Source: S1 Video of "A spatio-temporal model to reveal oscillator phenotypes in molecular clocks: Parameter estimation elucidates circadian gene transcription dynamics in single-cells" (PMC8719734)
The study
The authors build a statistical model of gene transcription with delayed negative feedback in single cells, extend it across space, and fit it to imaging data of the core clock gene Cry1 in slices of the mouse suprachiasmatic nucleus (SCN), the brain's master circadian clock.

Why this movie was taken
It is the raw recording of the first of three biological replicates to which the model was fitted. An organotypic SCN slice expressing a luciferase reporter of Cry1 (CRY1-LUC) was filmed with an EM-CCD camera; brighter light means more reporter. No treatment is described for this slice. Exposure was 0.5 h, so probably about 0.5 h per frame, over 5 to 6 days in all; 233 frames, no printed clock. Single panel, 200 by 354 pixels, no scale bar; a neuron is about 8 by 8 pixels. The paper does not explain the green and magenta/grey display colours, so what each one shows is unsure. Slice orientation is not labelled.

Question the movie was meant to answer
How does the Cry1 reporter signal change over time at each place in the slice, and does its behaviour differ between places?

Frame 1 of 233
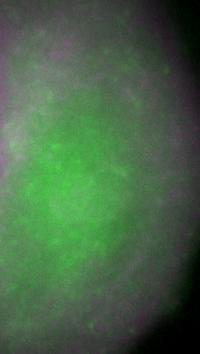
The tissue is a living slice of mouse SCN, whose neurons each run their own molecular clock. From other work, CLOCK and BMAL1 switch on Cry1 and the Per genes, with ROR and REV-ERB also shaping Cry1's timing. Hours later, CRY and PER proteins return to the nucleus and shut that transcription down, and the delay makes the loop cycle about once a day. Neuropeptides such as VIP and synaptic signals keep the neurons coupled, so the nucleus tends to oscillate as a population, with regional differences in timing. The luciferase follows Cry1 expression, smoothed and delayed by the reporter's own synthesis and decay. With no treatment described, the recording should show the slice's self-sustained rhythm and whether its timing and strength vary from place to place.

At the start, two overlapping signals have different distributions. One fills a compact oval, probably the SCN, and fades into the tissue around it. The other is dim inside the oval and strongest along the tissue beside one of its poles. Cry1-luc slices are often imaged together with a fluorescent reporter of neuronal calcium (PMC3666084, PMC7341843), so one signal may not be luciferase at all. The bright oval therefore does not by itself show that Cry1 is high. One frame cannot tell whether Cry1 expression is rising, peaking or falling.

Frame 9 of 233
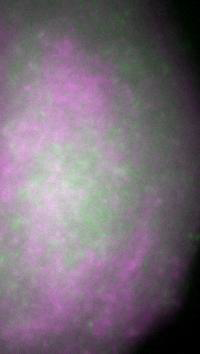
Neurons across the slice are probably entering the daily Cry1 rise together. Over about 4 h the layer that was weak at the start more than doubles in the core, the flank and the early pole, and nearly doubles in the strip outside the opposite pole. The layer that fills the oval gains only about 7% in the core and then levels off. The two are therefore separate signals. The fast one is probably CRY1-LUC, with CLOCK/BMAL1-driven synthesis outpacing luciferase decay as CRY/PER repression lifts.

Cells beside the early pole start with the most of this signal and gain proportionally least, so they are probably furthest along. The apparent advance from the poles and flank toward the centre is mostly not a delay: the core gains as much as the flank, and looks late only because the other layer is strongest there. In other SCN slices, phase waves arise from regional clock differences and coupling, without cells moving. Here any offsets are small beside the rise itself.

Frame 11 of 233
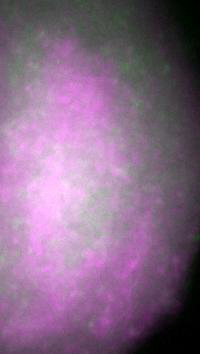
The SCN neurons are probably still building up CRY1-LUC together. Over about 1 h the added layer gains close to 20% in the core, the early flank, the off-centre patch and the strip beyond it, and somewhat less at the early pole. Tissue beside the early pole gains only about 5%, so its cells, which began highest, are already slowing toward their crest. The other layer hardly changes.

The patch's neurons therefore do not lag. The patch looks only neutral because the other layer is strong there relative to luciferase, and the core is brightest because it contains more of both signals. A similar proportional gain over most of the nucleus fits coupled neurons whose clocks are offset by much less than the rise takes, rather than a narrow front crossing the tissue. Structures stay in place, so migration is not needed. Probably, CRY/PER repression has eased and Cry1-driven luciferase synthesis outpaces decay.

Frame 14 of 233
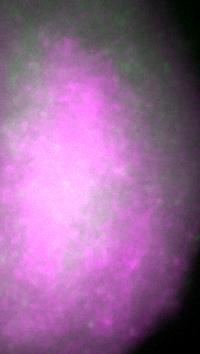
The slice's neurons are probably on the last part of the Cry1 rise, with luciferase synthesis still ahead of decay. Over about 1.5 h the added layer gains about 17% in both the off-centre patch and the strip beyond it, and 14% at the early pole. Tissue beside the early pole gains only about 3% and is nearly at its crest. In the core and flank the display reaches its limit, so a slowing there cannot be told from clipping, and the even glow does not prove synchrony.

The patch rises in step with the strip, so its neurons are neither silent nor delayed. It stands out because it has less luciferase than the core while keeping a strong second signal. That second layer is now falling slightly in the core and flank while CRY1-LUC still climbs, so it reports something with an earlier daily phase. A neuronal calcium reporter would behave like this, since in other Cry1-luc slices calcium peaks about 5.5 h before the luciferase (PMC3666084), but this is a guess. Weak tissue beyond the early pole barely responds.

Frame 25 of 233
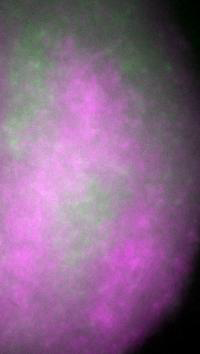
The slice probably passes its daily CRY1-LUC crest and enters the falling limb, as returning CRY and PER proteins repress transcription and luciferase decay exceeds synthesis. Over about 5.5 h the added layer crests first beside the early pole (about frame 15), then in the core and off-centre patch (16 to 17), and last in the strip beyond the patch (about 19). The whole sequence spans about 2 h. By the end the core and patch have each lost roughly a fifth of their crest signal, but the strip only about a tenth, which fits a later phase there.

The patch falls together with the core rather than well ahead of it. It looks like the first to turn because it has less luciferase against a strong second layer, so that layer soon dominates. The second layer itself drops only a few per cent in the core and is nearly level beside the early pole. The spread of crests therefore fits one shared pulse with small, graded offsets between coupled neurons. The core's exact crest remains uncertain because the display is clipped there.

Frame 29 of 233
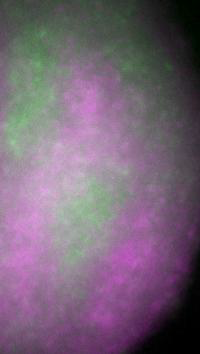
The SCN neurons are now probably well into the falling limb of the Cry1 cycle, losing luciferase faster than they make it. Over about 2 h the added layer declines by about 13 to 15% in the core, early flank, early pole, off-centre patch and the strip beyond it alike. The strip keeps a larger share of its crest because it crested later, not because it is now falling more slowly.

Meanwhile the original layer is steady in the core and patch, so its growing dominance there is unmasking as luciferase drains away. Only beside the early pole does it rise slightly, by 2 to 3%, hinting at a separate daily change in those cells.

A shared proportional decline across the nucleus fits CRY/PER repression lowering transcription while existing reporter mRNA and luciferase turn over at similar rates everywhere. It gives no sign of a regional difference in decay.

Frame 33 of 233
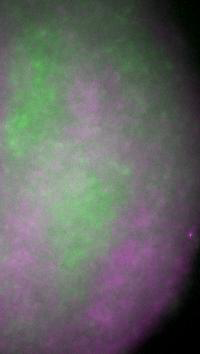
The SCN neurons are probably in the middle of the falling limb, with CRY/PER repression holding Cry1 transcription low while the remaining reporter mRNA and luciferase decay. Over about 2 h the added layer loses a further 16 to 20% in the core, flank, early pole, off-centre patch and strip. The fall has not slowed, so the trough is not yet reached. The strip still looks most positive because it crested later and has little of the other layer, not because its signal is steady.

The patch appears to widen into the core only because the draining luciferase uncovers the original layer, which hardly changes in either place, so no cells need move. Beside the early pole that layer does strengthen by a few per cent, and small bright points, probably individual cells, stand out. Those cells are therefore changing in their own daily phase, opposite to their falling luciferase. If the layer is a calcium reporter, which is a guess, they would be approaching their active phase while the rest of the nucleus is quiet.

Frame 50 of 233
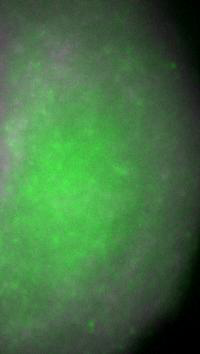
The slice's neurons probably reach their Cry1 trough and only just turn upward, as CRY/PER repression outlasts the old luciferase and then eases. Over about 8.5 h the added layer falls to about half in the core and strip, bottoms near frame 46, and has barely recovered by the end. Beside the early pole it bottoms near frame 42 and is already climbing, so cells there lead by about 2 h.

The bright domain that grows over the core and off-centre patch is the other layer. It stays level until about frame 41, then gains about 18% in the core, starting its rise some 2 to 3 h before luciferase turns. Beside the early pole it crests near frame 36 and then dips. It thus has its own daily rhythm with its own regional order, and cannot be a fixed reference image or a copy of CRY1-LUC. Neuronal calcium is a good candidate, since in other SCN slices its daily pulse starts dorsomedially and precedes Cry1-luc (PMC3666084), but the reporter is not identified here.

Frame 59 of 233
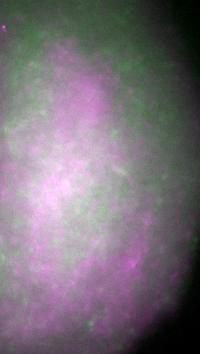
The SCN neurons now probably run through the steep part of their second shared Cry1 rise, as repression eases and luciferase synthesis outpaces decay. Over about 4.5 h the added layer climbs about 2.5-fold in the core and flank, more than doubles in the patch and early pole, and doubles in the strip. Half-rise comes first beside the early pole (about frame 52.5), then at the early pole (55), the core and flank (56), and last in the patch and strip (about 56.5), so the main regions are spread over only about 2 h.

The early look of the strip and early pole, and the neutral look of the patch, come from how strong the other layer is in each place. That layer crests in the core near frame 54 and is already fading while CRY1-LUC is still climbing fast, which separates the two signals by several hours.

The state repeats that of frame 11 about 24 h earlier, with features fixed in place, as expected if coupling keeps regional clocks at stable offsets.

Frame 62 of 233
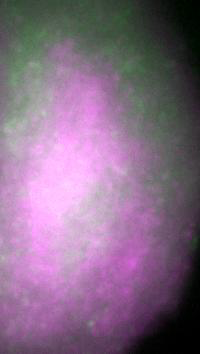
The SCN neurons are now probably nearing their second CRY1-LUC crest, with synthesis still ahead of luciferase decay but the gain slowing. Over about 1.5 h the added layer gains about 14 to 15% in the off-centre patch, the strip and the flank, and about 10% in the core, whose brightest part is close to the display limit. Tissue beside the early pole has levelled off at its crest, so those cells again lead by about an hour.

The patch loses its neutral look only partly, yet its luciferase rises as fast as its neighbours'. Its border with the core marks a step in signal strength, not a stalled wave: the patch holds less luciferase than the core. That could mean fewer expressing neurons or a weaker pulse per neuron.

The other layer keeps fading in the core while CRY1-LUC rises, so the two cannot be one signal displayed at different gains. The pattern resembles frame 14 about 24 h earlier, further evidence that coupled neurons keep their regional order.

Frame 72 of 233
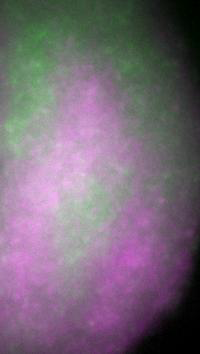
The neurons probably pass their second daily CRY1-LUC crest and enter the falling limb, as returning CRY/PER repression lets luciferase decay outpace synthesis. Over about 5 h the added layer crests beside the early pole almost at once, in the core and off-centre patch near frame 64, and in the strip near frame 67. By the end it has lost about a fifth in the core and patch but only about 6% in the strip, so neurons there peak 1 to 2 h later.

The patch looks first to turn because its luciferase is weaker than the core's against a strong second layer, but it falls in step with the core. Beside the early pole the second layer is nearly level, so its growing dominance there is mostly unmasking.

The order repeats frames 14 to 25 about 24 h earlier, through the fall as well as the rise, consistent with coupled, phase-offset neurons. The strip's crest is about 14% lower than the day before and far from the display limit, so the reporter rhythm is losing amplitude while keeping its timing.

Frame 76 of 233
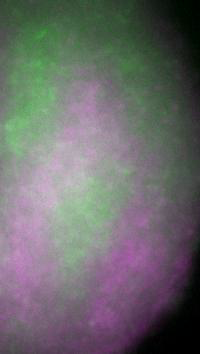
The SCN neurons are probably now well into their second falling limb, with CRY/PER repression holding Cry1-driven synthesis below luciferase decay. Over about 2 h the added layer drains from the core, early flank, early pole, off-centre patch and tissue beside the early pole by about 13 to 14%, and from the strip by about 12%. This near-equal loss, without a moving front, fits many cells turning over already-made reporter on similar schedules. The strip simply started down later.

The patch seems to spread into the core only because luciferase drains away. The original layer is constant in both, so its edge is a balance between two signals and not a cell boundary. Beside the early pole that layer rises by about 2%, the start of a separate change in those cells.

The sequence closely matches frames 25 to 29, about 23.5 h earlier, in rate as well as in place. That suggests a stable regional order near a daily period.

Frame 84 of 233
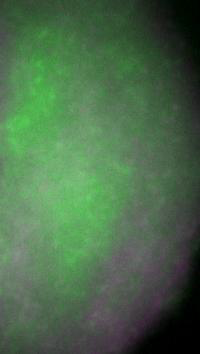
The SCN neurons are probably still descending toward their second CRY1-LUC trough, with CRY/PER repression limiting synthesis while old luciferase decays. Over about 4 h the added layer loses 34 to 39% in the core, flank, early pole, off-centre patch and strip, without clearly flattening. It falls least, about 29%, beside the early pole, where the earlier-phased cells are probably slowing toward their trough. The strip's lingering trace fits its later phase and its weak second layer.

That second layer stays level in the core and patch, so its apparent spread is unmasking. Only beside the early pole does it truly strengthen, by about 4%, cresting near frame 83, when several cell-sized points stand out. The same crest came near frame 36, so these cells repeat it about every 23.5 h.

The second signal therefore has a regional phase order of its own. If it reports neuronal calcium, which is a guess, cells beside the early pole become active many hours before the core does.

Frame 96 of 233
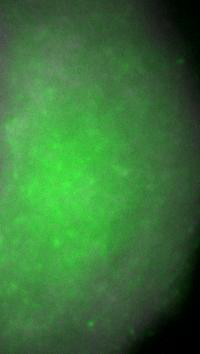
The core's neurons probably pass their Cry1 trough, with repression outlasting the old luciferase. Over about 6 h the added layer falls by about a third in the core and strip and flattens near frame 94. Beside the early pole it bottoms near frame 89 and is already recovering, so those cells turn about 2.5 h earlier.

The second layer takes over the core and off-centre patch by a real rise of about 10 to 13%, starting near frame 87 or soon after, while luciferase is still falling. Beside the early pole it has passed its crest and dips slightly, so that tissue's neutral look comes from both changes at once. From other work, neuronal calcium begins its brief daily pulse in dorsomedial SCN and peaks about 5.5 h before Cry1-luc (PMC3666084). This second signal probably reports something similar, and the tissue beside the early pole may be dorsomedial, although orientation is unlabelled.

The pattern resembles frames 1 and 50, again suggesting a near-daily period with regional offsets held by coupling.

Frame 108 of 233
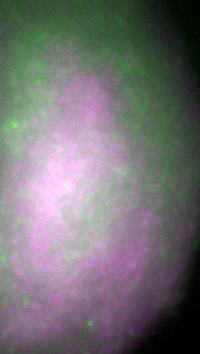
The neurons probably climb through a third daily Cry1 rise, as CRY/PER repression eases and CLOCK/BMAL1-driven luciferase synthesis overtakes decay. Over about 6 h the added layer roughly triples in the core and flank and more than doubles in the patch and strip. Half-rise comes near frame 99 beside the early pole, about 102 at the pole itself, 103 in the core and flank, and 104 in the strip, so the strip is again last and the whole spread is 2 to 3 h. In the strip, cell-sized luciferase spots brighten at sites that were also bright in earlier cycles, as expected of single rhythmic neurons.

The second layer crests in the core near frame 102 and fades while CRY1-LUC is still climbing. Beside the early pole, one cell-sized point switches on in this layer within about 1 h, at frames 103 to 104, and stays bright. It has no matching jump in luciferase, so it is not a Cry1 burst.

This order matches the rises ending near frames 11 and 59. Three repeats in fixed places support stable phase differences held by coupling.

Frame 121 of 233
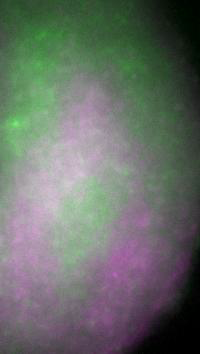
The neurons probably pass a third daily CRY1-LUC crest and start falling, as returning CRY/PER repression lets luciferase decay outpace synthesis. Over about 6.5 h the added layer crests near frame 109 beside the early pole, 111 to 112 in the core, flank and off-centre patch, and 114 in the strip. By the end the core has lost about 23% and the strip about 10%. The patch again turns neutral early mainly because its luciferase is weaker than the core's, as its crest is nearly simultaneous.

The core's second layer has been falling since near frame 102, about 4.5 h before the luciferase crest. That lead, and its shorter pulse, resemble neuronal calcium ahead of Cry1-luc in other slices (5.5 h in PMC3666084), so this is probably a second reporter. The bright point beside the early pole stays on throughout at constant strength, unlike its rhythmic neighbours.

The strip's crest is lower again, by about 11%, while the timing holds near 24 h. The reporter rhythm is therefore losing amplitude, but its regions are not visibly drifting apart.

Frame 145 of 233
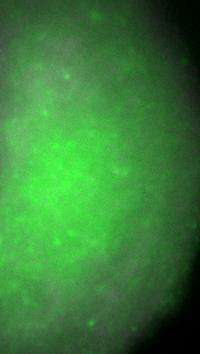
Most of the slice's clock neurons probably go through their CRY1-LUC trough and barely begin the next rise, with CRY/PER repression outlasting the old luciferase. Over about 12 h the added layer drains steadily and bottoms near frame 141 in the core and strip, but near frame 136 beside the early pole, where cells again lead by about 2.5 h.

The core's second layer stays level for about 6 h, then climbs about 20% in the last 5 to 6 h, lighting many cell-sized points. Beside the early pole it crests near frame 131, long before the core, then fades. Opposite changes in neighbouring tissue show real phase offsets in this second, probably calcium-like, signal.

Two isolated bright points beside the early pole behave differently. One that had been on steadily goes dark within a single frame, between 140 and 141, and another appears near frame 131 and is still on at the end. Their abrupt switching, without a luciferase change, is unlike a daily rhythm and may mark a stressed or dying cell.

The pattern resembles frames 1, 50 and 96, so the regional order holds near 24 h.

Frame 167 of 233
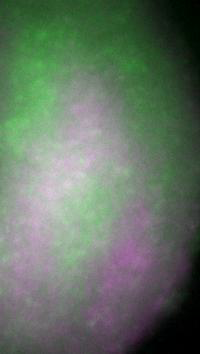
The neurons probably complete a fourth daily CRY1-LUC rise and enter the falling limb, as CLOCK/BMAL1-driven synthesis gives way to CRY/PER repression and luciferase decay. Over about 11 h the added layer passes half-rise near frame 146 to 147 beside the early pole, 149 at the pole, and about 151 in the core, flank and strip. It crests near frame 156 beside the pole, 159 in the core, 160 in the patch and 162 in the strip. The order of leading cells beside the pole and a late strip is thus kept, with a spread of about 2 to 3 h.

The core's second layer crests near frame 148, about 5.5 h before luciferase, and fades with its cell-sized points while CRY1-LUC still climbs. The remaining isolated bright point beside the early pole vanishes abruptly at frame 147.

The patch does have a clear luciferase pulse, more than doubling, but it looks neutral because the daily crests are lower than at the start while the second layer has drifted upward. A crest about 24 h after the previous one suggests coupling still holds regional phases in this untreated slice.

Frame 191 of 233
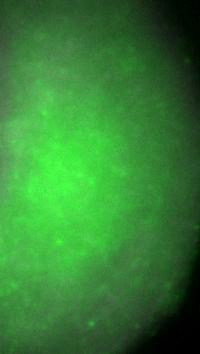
The neurons probably descend to the trough between their fourth and fifth CRY1-LUC pulses, and the core only reaches its turning point, with repression just beginning to lift. Over about 12 h the added layer falls to about 40% in the core and strip, bottoming near frame 189. Beside the early pole it bottoms near frame 183 and is climbing again by the end, so those cells keep a lead of about 3 h.

The core's second layer is level at first, then climbs about 17%, fastest in the last 4 to 6 h, when several cell-sized points emerge, probably individual neurons. Beside the early pole it crests near frame 178, dips by a few per cent, and begins to rise again with the core. Its neutral look there comes mainly from returning luciferase.

These opposite changes fit stable phase offsets between coupled regions. The state closely resembles frame 145, about 23 h earlier, so the regional order now persists through about four cycles. CRY1-LUC is near its minimum while the second, probably calcium-like, signal is near its maximum.

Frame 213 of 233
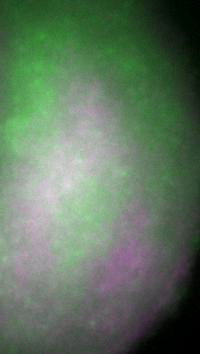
The neurons probably complete a fifth daily CRY1-LUC pulse, with CLOCK/BMAL1-driven synthesis giving way to CRY/PER repression and luciferase decay. Over about 11 h the added layer passes half-rise near frame 194 beside the early pole, 197 at the pole, 198 in the core and flank, and 199 in the strip. It crests near frames 204, 207, 207 and 210 in the same order, then falls for the last 2 to 3 h. The leading cells and the late strip therefore keep their places, about 3 h apart at the crest.

The core's second layer peaks near frame 196, about 5.5 h before luciferase, as in the previous cycles. The patch's lack of added-layer excess does not mean it lacks a pulse: its luciferase rises about 2.5-fold with the core's, but the daily crests have shrunk while the second layer has crept up.

By now the strip's luciferase swing is little over half that of the first cycle, yet crests stay about 24 h apart. Because regions have not drifted apart, luciferin depletion or weaker rhythms per cell explain the damping better than regional desynchrony, though neither was tested.

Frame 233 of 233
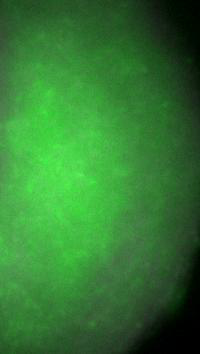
The neurons probably descend nearly to another CRY1-LUC trough, with CRY/PER repression holding synthesis below luciferase decay. Over about 10 h the added layer drains by 50 to 60% in the core, flank and strip. In the core it is still falling at the last frame, so the next Cry1 rise has not begun there. Beside the early pole it bottoms a few frames before the end, as expected of the leading cells.

The second layer crests beside the early pole near frame 226, then softens, while in the core it stays level until the last 3 h and only then climbs. This repeats the start of each earlier pulse, ahead of the luciferase turn.

Five crests about 24 h apart in this untreated slice therefore keep one regional order, as expected if coupling holds local clocks at stable offsets. The luciferase crests have damped, most clearly in the outer strip, without a visible loss of timing. The second layer's identity is still unconfirmed, but a calcium-like neuronal reporter fits its phase.

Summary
In the SCN, CLOCK and BMAL1 are known to drive Cry1, and CRY and PER proteins later repress it. That delayed feedback gives a daily rhythm, and neuropeptide coupling keeps neurons aligned. The display holds two separate signals. The layer weak at the start (the "added" layer) is very probably CRY1-LUC. In the core it crested near frames 16, 64, 111, 159 and 207 and bottomed near 46, 94, 141 and 189. Both give a period of about 23.8 h at 0.5 h per frame, with a rise of about 9 h and a fall of about 15 h.

The other layer has a brief pulse, a long level trough and a slow upward drift. It crests in the core near frames 54, 102, 148 and 196, about 5 h before CRY1-LUC. That fits a fluorescent reporter of neuronal calcium, which peaks about 5.5 h before Cry1-luc in other slices (PMC3666084), but its identity is a guess.

Each cycle kept one order: cells beside the early pole led, the core, flank and off-centre patch followed nearly together, and the outer strip was last. Cells did not migrate. Feedback and coupling explain this well, but neither was tested.

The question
The movie answers it largely. The Cry1 reporter rises and falls daily almost everywhere, and places differ in strength more than in timing. Luciferase beside the early pole reaches half-rise about 1 to 2 h before the core and crests 0.5 to 1.5 h before it. The strip crests about 1.5 h after the core. The core has the largest swing. The pulse damps: the strip's swing falls by about 45% over five crests and the patch's by about 35%, with no visible spread of phases. Damping in the core is underestimated because the first crests are clipped. Display brightness is not calibrated, so transcription rates cannot be read; raw data would be needed.

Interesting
1. The patch looks inactive but is not. Its luciferase cycles with the core's; it seems neutral because it has less luciferase under a strong second signal. It also falls about 0.5 h before the flank. A different cell mix could explain this, but I am unsure. Test: stain the slice for VIP and AVP and compare local waveforms.

2. Beside the early pole, the second signal crests near frames 36, 83, 131, 178 and 226, about 9 h before the core, yet luciferase there leads by only 1 to 2 h. The order is sure, the cause is not. From other work, calcium waves start dorsomedially, so this may be dorsomedial SCN whose activity and Cry1 phases are coupled unusually. Test: image identified calcium and Cry1 reporters together, then block VIP signalling and see whether the gap changes.

3. Two cell-sized points there switched on and off abruptly in the second layer only, one from about frame 103 to 140 and one from about 131 to 146. They may be stressed or dying cells, or debris. Confidence is low. Test: track them with a viability dye.

